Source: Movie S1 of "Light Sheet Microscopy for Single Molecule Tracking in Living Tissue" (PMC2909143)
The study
The authors build a microscope that lights the sample from the side with a thin sheet of laser light (about 3 µm thick) and collects fluorescence with a 40×, NA 1.2 water immersion objective and a fast EMCCD camera. They test it on single fluorescent molecules in solution and in living insect salivary glands.

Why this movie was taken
It is part of the comparison of light sheet with standard epi-illumination in solution. There are no cells. The sample is 500 kDa dextran (Stokes radius 26.5 nm) labelled with a far-red ATTO647 dye, diffusing freely in buffer (PBS in the caption, transport buffer in the main text) at room temperature. Grey level is dye fluorescence. Left panel: epi-illumination. Right panel: the same sample with the light sheet. Camera and laser power settings are the same for both. Recorded at 98.91 Hz (10 ms exposure, about 10.1 ms per frame), displayed at 30 Hz. Field of view 19.2 × 19.2 µm, probably for each panel (about 0.15 µm per pixel).

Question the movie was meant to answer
How do the signals of single diffusing molecules and the background compare between the two kinds of illumination?

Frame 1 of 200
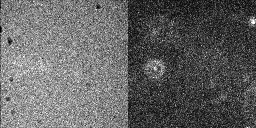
The system is a dilute solution of 500 kDa dextran, a flexible, branched glucose polymer coiled into a particle of about 26.5 nm Stokes radius and carrying ATTO647 dye. With no cells, membranes or binding partners, thermal collisions with water alone should drive its motion. Stokes-Einstein predicts a diffusion coefficient near 8 µm²/s, so each coil should wander roughly 0.6 µm sideways per 10 ms frame, and also move in depth through the focal plane. The experiment asks whether single coils stand out better when only a thin layer of solution is excited.

Under epi-illumination, dextran throughout the depth of the solution is excited, and its summed fluorescence forms a high, grainy haze in which I cannot pick out any coil with confidence; the dark specks are probably dirt in the light path. Under the light sheet, most coils outside the layer stay unexcited, so the background is low and individual emitters appear. A compact bright spot at the far edge is probably a dextran near focus. The ring about 3 µm across, with a central dot, fits a defocused coil, probably about a micrometre from the focal plane but still lit by the sheet. One frame cannot yet show their movement.

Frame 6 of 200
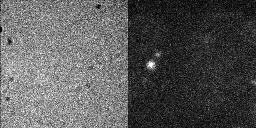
Thermal motion carries individual dextran coils through the light sheet in depth as well as sideways, over about 50 ms. The ring-shaped coil contracts from about 3 µm across to a compact bright spot, most abruptly between frames 4 and 5. This supports the earlier reading of a defocused emitter: the coil has drifted into the focal plane, concentrating its light. Its net sideways shift is only about 0.9 µm, within the range expected for free diffusion.

A second, fainter coil sharpens nearby and moves roughly 2 µm toward it between frames 3 and 5, then barely shifts. That is fast for the nominal size, so it may be a smaller chain in a polydisperse sample, or chance. Their unlike paths argue against shared flow, and their closeness is no evidence of binding. The coil at the far edge blurs and fades, probably by leaving focus. Under epi-illumination, the haze still hides any such passage.

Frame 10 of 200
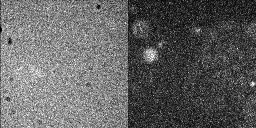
Diffusion now carries the brightest dextran back out of the focal plane. Between frames 7 and 10 its image widens steadily from about 1.5 to over 2 µm while dimming at the centre, as its light spreads out. A filled disc this small only means that it is less defocused than when it appeared as a 3 µm ring, so its side of the focal plane cannot be read. Its net sideways shift, about 1.4 µm in 40 ms, fits the nominal size.

Its fainter neighbour shifts about as far in a similar direction, at a pace that weakens the smaller-chain idea. Local drift is possible, but a third coil moves mainly sideways and the far-edge coil does not join them, so bulk flow is unlikely. The third coil sharpens abruptly in frame 9, then blurs, and a large defocused coil becomes visible by frame 10. The grainier light-sheet background is display rescaling, not more dextran. Epi-illumination still reveals no distinct coil.

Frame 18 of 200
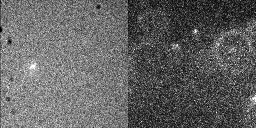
Diffusion in depth now takes the brightest dextran coil far out of focus: it spreads from a disc of about 2 µm to a dim ring near 4 µm by frame 15 and roughly 7.5 µm by frames 17 and 18, barely above the background. The faint ring shows that the coil is still within the excited layer or its edge, and dimmed mainly because its light is spread so thinly. Another coil appears as a ring about 6 µm wide, clearer by frame 18, so it too must be well out of focus yet still excited.

Under epi-illumination, one coil finally emerges from the haze. A vague patch in frame 10 tightens to a compact spot by frames 12 to 14, blurs around frames 16 and 17, then brightens again, so only a bright, nearly focused coil beats the background there.

The neighbour barely shifts from frames 11 to 15, then moves about 1.8 µm in 20 ms, fast for its nominal size. The third coil hardly travels, again arguing against bulk flow.

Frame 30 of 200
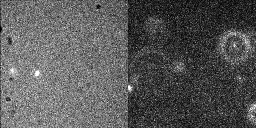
Diffusion in depth brings new dextran coils toward focus while others leave. Under the light sheet, the coil with the very large ring image approaches the focal plane: after staying broad through frame 24, its ring tightens to under 5 µm by frame 30, regaining a clear central dot. This supports reading it as one emitter far from focus yet still excited. Across the field, a faint ring about 7 µm wide persists where the brightest coil spread out, so that coil has probably stayed near the edge of the excited layer. A second coil sharpens from a blur at the opposite edge, while one of the two compact coils fades by about frame 24. The other moves about 2 µm in 20 ms as it blurs, far beyond the typical 0.8 µm for the nominal size, then slows, so a smaller chain or chance is possible.

Under epi-illumination, the first coil stays compact from frame 20 to 30, shifting only 0.3 µm over the last 60 ms. Free diffusion allows this by chance, but a larger chain or aggregate is possible. A second coil comes into focus by frame 24 and moves away from it, so neither binding nor shared flow is evident. Defocused coils remain largely hidden there.

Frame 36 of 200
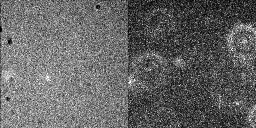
Thermal motion keeps exchanging dextran coils between focus and defocus, each on its own path. Under epi-illumination, the first compact coil drifts about 1.7 µm sideways in 60 ms, then dims and spreads in frames 35 and 36, probably leaving focus. That displacement fits the nominal coil size and weakens my earlier suggestion of a larger chain or aggregate. Its brief elongation in frame 33 probably records movement within the 10 ms exposure. Once blurred, it nearly sinks into the haze.

Under the light sheet, the coil with the bright ring shifts about 1.5 µm sideways, but its ring stays near 4.5 to 5 µm, so its approach to focus has paused. Another coil recedes, its disc of about 3 µm becoming a faint ring near 4 µm. The broad, faint ring nearby tightens from about 7 to 6 µm and becomes clearer by frame 36, so the brightest coil of the opening frames, if this is its ring, is probably nearing focus again. Between them, a compact coil hovers near focus. These unlike depth changes argue against stage or focus drift.

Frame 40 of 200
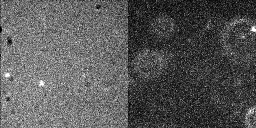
Diffusion reshuffles the coils in depth again. Under epi-illumination, two blurred dextrans tighten into bright compact spots by frame 38 and stay in focus. They appear to be the two coils already followed, so the departure at frame 36 was only a brief excursion. One shifts about 1.3 µm over 40 ms while the other stays within about 0.5 µm, so any shared depth change is not matched by sideways flow. Their joint sharpening could be chance or a slight focus shift.

Under the light sheet, the bright-ring coil moves away from focus: its ring widens from about 5 to 6 µm, mostly by frame 37, then holds, reversing its earlier approach. Opposite it, the broad, faint ring contracts from about 6 to 4 µm, so that coil moves quickly toward focus. The upper coil on the same side tightens from about 4 to 3.5 µm, while the compact coil fades out. By frame 40 a very bright coil has entered across the field edge, nearly in focus and perhaps carrying more dyes. The dimmer background then is display rescaling.

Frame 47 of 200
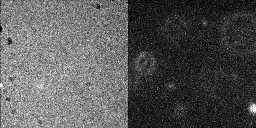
Diffusion in depth separates the two dextran coils that had sharpened together under epi-illumination. One blurs between frames 43 and 45 and nearly sinks into the haze with little sideways travel, while the other stays compact and wanders about 1.9 µm to the field edge. That distance in 70 ms fits the nominal size, and their parting weakens the idea of a shared focus shift.

Under the light sheet, a coil at the lower field edge approaches focus, its ring becoming a disc of about 3 µm by frame 43 and a bright spot near 1.6 µm by frame 47. Across the field, another contracts from about 5 to 3 µm by frame 45, then widens slightly, while the coil above it spreads and fades. The bright coil that had just appeared is gone by frame 42 with no ring, so it probably left sideways. Another is visible for only about 30 ms. Background changes in both panels probably reflect display rescaling.

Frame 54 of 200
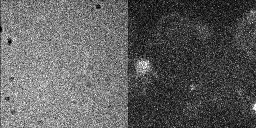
Diffusion in depth proves readily reversible for the dextran coil nearest the light sheet's side edge. It first moves away from focus, its ring widening from about 3.3 to over 4 µm by frame 49, then returns. The ring becomes a 2.6 µm disc by frame 52 and a brighter 2.1 µm one by frame 54, with little net sideways travel. A fainter patch on its edge-ward flank, present throughout this interval, is probably a second coil overlapping in projection.

A dim compact coil travels about 3.3 µm in 50 ms, then nearly stops. That is well beyond the typical 1.3 µm for the nominal size, so a smaller chain with fewer dyes is plausible. The coil below initially moves the same way, but the others do not, arguing against field-wide flow.

Under epi-illumination, one coil, perhaps the one that sank earlier, sharpens briefly in frame 48. The edge coil is lost by frame 52, and by frame 54 the haze hides everything.

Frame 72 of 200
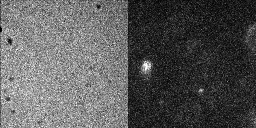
Diffusion takes the dextran coil nearest the light sheet's side edge through another full excursion in depth. Its 2.1 µm disc opens into a dim ring of about 3.5 µm by frames 57 to 63, then contracts to a bright spot by frame 72. Since the brightness returns, the dimming came from defocus, not bleaching. Over 180 ms it strays about 1.5 µm sideways and ends only 0.5 µm from its start, against a typical 2.4 µm for the nominal size, so chance or a larger, slower chain could explain its long stay.

The faint patch on its flank proves to be a second coil: it sharpens into a compact spot near the edge by frames 59 to 63, closes in as the first coil tightens, and by frame 68 the two images merge. The elongated spot at 72 therefore probably contains both. One was sharp while the other was a ring, so a shared focus shift is unlikely, as the cut-off ring at the opposite edge also shows by tightening to about 4 µm by frame 66 and then fading and widening. The bright edge coil is gone by frame 63, probably sideways. The dim compact coil, if it is the earlier fast mover, shifts only about 1.5 µm net, weakening the smaller-chain idea.

Epi-illumination reveals no distinct coil.

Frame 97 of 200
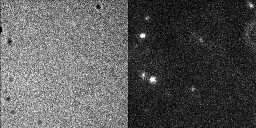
Diffusion has brought several dextran coils into the light sheet's focal plane at once. The bright coil near the side edge tightens to about 1 µm by frame 76, while the second coil, by then only a diffuse patch beside it, sharpens into a distinct neighbour by frames 85 to 89. The pair's separation varies between about 0.9 and 1.6 µm and its axis rotates, so nothing indicates a stable link, though their identities can no longer be assigned securely.

Another bright coil enters from the side edge by frame 89, moving inward about 1.4 µm in 40 ms, as the nominal size allows. The opposite-edge ring broadens beyond 6 µm by frame 85, then returns to about 4.5 µm if it is the same coil. This crowding is probably a chance number fluctuation. Under epi-illumination, only two faint spots, one flickering around frames 86 to 92 and one in frame 93, may be coils.

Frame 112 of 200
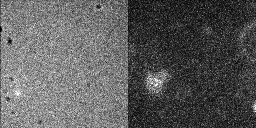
Diffusion in depth now disperses the crowd of dextran coils in the light sheet's focal plane, one by one. The faint member of the close pair fades and by frame 105 lies about 2.8 µm from the bright one, confirming that they were not linked, if the same coil is followed. The inward-moving coil near the side edge stays compact through frame 105, blurs by 107 and is nearly lost by 109. The bright coil leaves last, spreading from about 1.4 µm to a 3 µm disc between frames 109 and 112. These staggered exits argue against a shared focus shift. The disc's side lobe is probably a separate defocused coil, visible there as a faint broad patch since about frame 100.

The bright coil ends only about 0.5 µm sideways from its start after 150 ms, against a typical 2.2 µm, modestly favouring a larger chain or aggregate, though its identity is uncertain.

A new coil sharpens at the opposite edge by frame 112. Under epi-illumination, a faint hint at frame 109 becomes a distinct spot by 111 and 112, probably a coil reaching focus.

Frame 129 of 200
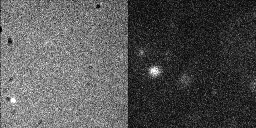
Diffusion brings the bright light-sheet dextran back toward focus, so its departure by frame 112 was only an excursion. Its disc tightens from about 3 to 2.2 µm by frame 118, opens into a dim ring near 3.7 µm by 123, then collapses to a bright 1.8 µm spot by 129. The regained brightness points to defocus rather than bleaching, and a net sideways shift of about 1.7 µm in 170 ms fits the nominal size.

The side lobe separates as its own coil, confirming that overlap: it sharpens just as its neighbour's ring is widest, then blurs as the neighbour refocuses. These opposite changes argue against a shared focus shift. Another coil appears near the side edge by frame 118 and fades from 126.

Under epi-illumination, one coil stays compact from frame 115 to 129, straying only about 1.2 µm net since 112. A larger, brighter chain or aggregate would linger and beat the haze more easily, but chance remains possible.

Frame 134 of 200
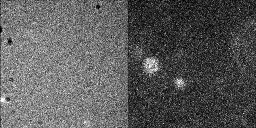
Diffusion carries the bright light-sheet dextran through focus and out again in about 50 ms. Its image tightens from 1.8 to about 1.3 µm by frame 131, then opens slowly until frame 133 and abruptly to a 2.5 µm disc by 134, while it shifts only about 1 µm sideways, close to the 1.3 µm typical of the nominal size.

Its neighbour condenses from a dim patch near 2 µm to a compact spot by frame 131 and blurs again at 134. Its elongation in frame 132, along its largest step, probably records motion during the exposure. The joint blurring could be a brief focus shift, but the faint coil near the side edge spreads while these two sharpen, so independent diffusion remains likelier.

Under epi-illumination, the compact coil travels about 1.5 µm and reaches the field edge, its lopsided outline probably due to masking by a fixed dirt speck. That pace weakens the case for a larger chain or aggregate.

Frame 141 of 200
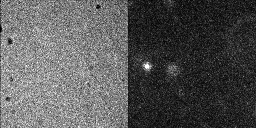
Diffusion returns the bright light-sheet dextran to focus after another brief excursion. Its disc widens slightly to about 2.7 µm, shows a ring with a central dot by frame 137, then tightens through 2.1 µm at frame 139 to a brilliant spot near 1.3 µm at 141. Typical depth diffusion at the nominal size, about 0.8 µm in 40 ms, could produce this. The coil shifts only about 0.6 µm sideways in 70 ms, less than the typical 1.5 µm but unremarkable for one short stretch.

Its neighbour spreads into a faint ring of about 2.6 µm and begins tightening only by frame 141, travelling about 2.1 µm. Because it stays broad while the bright coil sharpens, the joint blurring I noted at frame 134 was probably not a focus shift. Another coil becomes faintly visible at the upper field edge from frame 139.

Under epi-illumination, the compact coil is gone by frame 137, probably across the field edge, and the haze again hides any others.

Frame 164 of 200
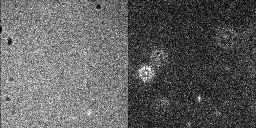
The brightest light-sheet dextran now behaves like a rather slow particle. It stays compact near focus from frame 141 to 162, about 210 ms, although depth diffusion at the nominal size would typically carry it 1.9 µm. Its sideways steps over 40 ms average about 0.5 µm against an expected 1.1 µm, suggesting a diffusion coefficient near 2.5 rather than 8 µm²/s over this stretch, though one short path leaves an error near 1 µm²/s. Together with its brightness, this favours a larger chain or aggregate, without excluding chance.

Its neighbour, if followed correctly, takes steps averaging near the nominal value and repeatedly changes depth, sharpening by frame 149, blurring, then tightening at 158 to 160. That contrast argues against a generally viscous solution.

By frame 164 both spread, the bright coil into a 2.6 µm disc, yet a dim coil elsewhere is sharp, making a focus shift unlikely. A defocused coil across the field tightens to about 2 µm near frame 150, then widens again and remains a ring. Under epi-illumination, one coil flickers near the lower edge from about frame 146 and becomes distinct at 164.

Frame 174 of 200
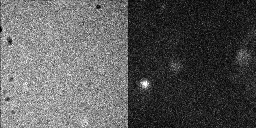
Diffusion in depth carries the bright light-sheet dextran out a little further and then back. Its disc widens to about 3 µm by frames 167 to 169, tightens to 2.2 µm by 172, and collapses to a bright spot near 1.5 µm by 174, so the dye has not bleached. The coil barely moves sideways until 169, then shifts about 1.7 µm in 30 ms. Its steps now suggest roughly 5 µm²/s, though disc centres are imprecise, which weakens my slow-particle estimate.

Its fainter neighbour moves away, and a ring-shaped coil across the field tightens from about 3.5 to 2.3 µm while travelling nearly 4 µm, well beyond the typical 1.8 µm. All three coils share a partly common direction between frames 169 and 172, so brief drift or flow may add to diffusion, although their earlier paths differ. The small sharp coil is lost after 169.

Under epi-illumination, the coil stays compact through frame 171, then spreads and nearly sinks into the haze.

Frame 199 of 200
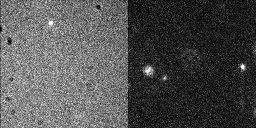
Thermal diffusion still accounts for the motion of the dextran coils. The bright light-sheet coil tightens to about 1.1 µm at frame 178, opens into a dim 2.3 µm disc by 187, refocuses by 195 and is broadening again at 199. Its sideways steps lengthen from about 0.6 to 1.5 µm, averaging near 6 to 7 µm²/s here, faster than in the preceding slow stretch. Averaged since frame 72 it comes to about 5 µm²/s, and both stretches lie within chance of that. It is somewhat below nominal, so a moderately larger chain with extra dyes is plausible.

The opposite-edge coil sharpens by frame 182. In frame 189 its image is drawn out into two lobes, and for the next 40 ms the spot there is compact but carries only about 60% of its former light, recovering by 199. Defocus cannot easily explain this; partial dye blinking or exchange with a dimmer coil could. Between 195 and 199 these two spots move in opposite directions, weakening the idea of shared flow. The faint neighbour becomes a ring near 6 µm, then partly tightens, while a small compact coil appears.

Under epi-illumination, a vague patch visible from frame 187 condenses into one brilliant spot by 197 and 198, probably a coil reaching focus. The light sheet, by contrast, reveals defocused coils too.

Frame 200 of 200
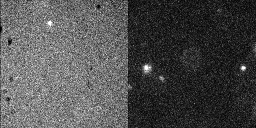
Over this last 10 ms step, thermal motion brings the bright light-sheet dextran coil back toward focus. Its grainy disc of about 1.7 µm concentrates into a brilliant core near 1.2 µm with a faint skirt, so the broadening at frame 199 was only a brief excursion. A depth step of about 0.4 µm, typical for the nominal size, could do this, and the sideways shift is similar.

The small coil beside it moves about 0.5 µm while dimming and stretching, probably leaving focus, though motion during the exposure or photon noise could add to the stretch. The compact coil near the opposite edge shifts only about 0.15 µm, and the faint ring between them persists. These unlike changes again fit independent diffusion.

Under epi-illumination, the one visible coil stays sharp. Only such a bright, focused coil beats the fluorescence of the full solution depth, whereas the light sheet reveals several coils, including dim and defocused ones.

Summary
This is a passive system: dextran coils are jostled by water, and each wanders sideways and in depth on its own path. Stokes-Einstein predicts about 8 µm²/s for the nominal size, and the coils I could follow gave roughly 4 to 14 µm²/s, with large errors. A coil's image reports its depth: a spot near focus, a disc or ring away from it. Under the light sheet, one coil came into focus within 0.05 s and by 0.17 s had opened into a barely visible ring about 7.5 µm wide. That ring persisted faintly, then contracted from 0.35 s, so the bright coil that followed is probably the same one. From about 0.4 s this bright coil can be followed frame by frame, though less securely beside a close companion, and it repeatedly left and regained focus until 2.0 s; its returning brightness argues against permanent bleaching. Other coils came and went, including one with a ring of 4 to 6 µm at 0.35 s. Several crowded into focus near 0.97 s and dispersed by 1.12 s. Under epi-illumination, coils emerged only intermittently, as at 0.1 to 0.5, 1.2, 1.7 and 2.0 s. Unlike paths and depth changes argue against sustained flow or focus shift, though brief drift near 1.7 s is possible.

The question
The movie answers this clearly in kind but only partly in amount. Under epi-illumination, dye throughout the solution depth should make a high, noisy background. Frames 1, 72 and 141 reveal no certain coil, whereas frames 36 and 200 show only bright ones at or near focus; a coil stands clear of the noise in roughly three fifths of all frames. Under the light sheet every frame shows at least one, focused coils stand out sharply in frames 72, 141 and 200, and even defocused rings are visible in frames 1 and 36. The gain in contrast against noise is therefore plain, and fits a lower background. Absolute background and signal per coil cannot be compared, because each panel's grey scale is stretched separately and changes between frames, the brightest cores are clipped, the panels show different coils, and dye number is unknown.

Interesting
First, the bright light-sheet coil averages about 5 µm²/s from 0.7 to 2.0 s, somewhat below the 8 expected, and lies within about 0.4 µm of the same place in frames 72, 141 and 200, although free diffusion would typically carry it 5 µm or more. It roamed about 4 µm in each direction between these times. A larger chain or aggregate is plausible with moderate confidence, though coils that stay in view long enough to follow tend to be slow ones; loose confinement is possible only with low confidence, and the returns may be chance. Continuous three-dimensional tracking, with mean squared displacement over longer lags, would test this.

Second, compact coils differ greatly in brightness, as in frames 72 and 200. Polydisperse chains, uneven labelling or aggregates are plausible, but depth within the sheet also matters. I am fairly sure of the difference, not its cause. Comparing brightness with diffusion coefficient, before and after size fractionation, and counting bleaching steps on immobilised coils could separate these.

Third, the opposite-edge spot stayed compact but lost about 40% of its light for some 40 ms after frame 189. Partial dye blinking is possible, with low confidence, since its image was two-lobed just before and coils may have exchanged. Immobilised coils recorded under identical light would reveal blinking.

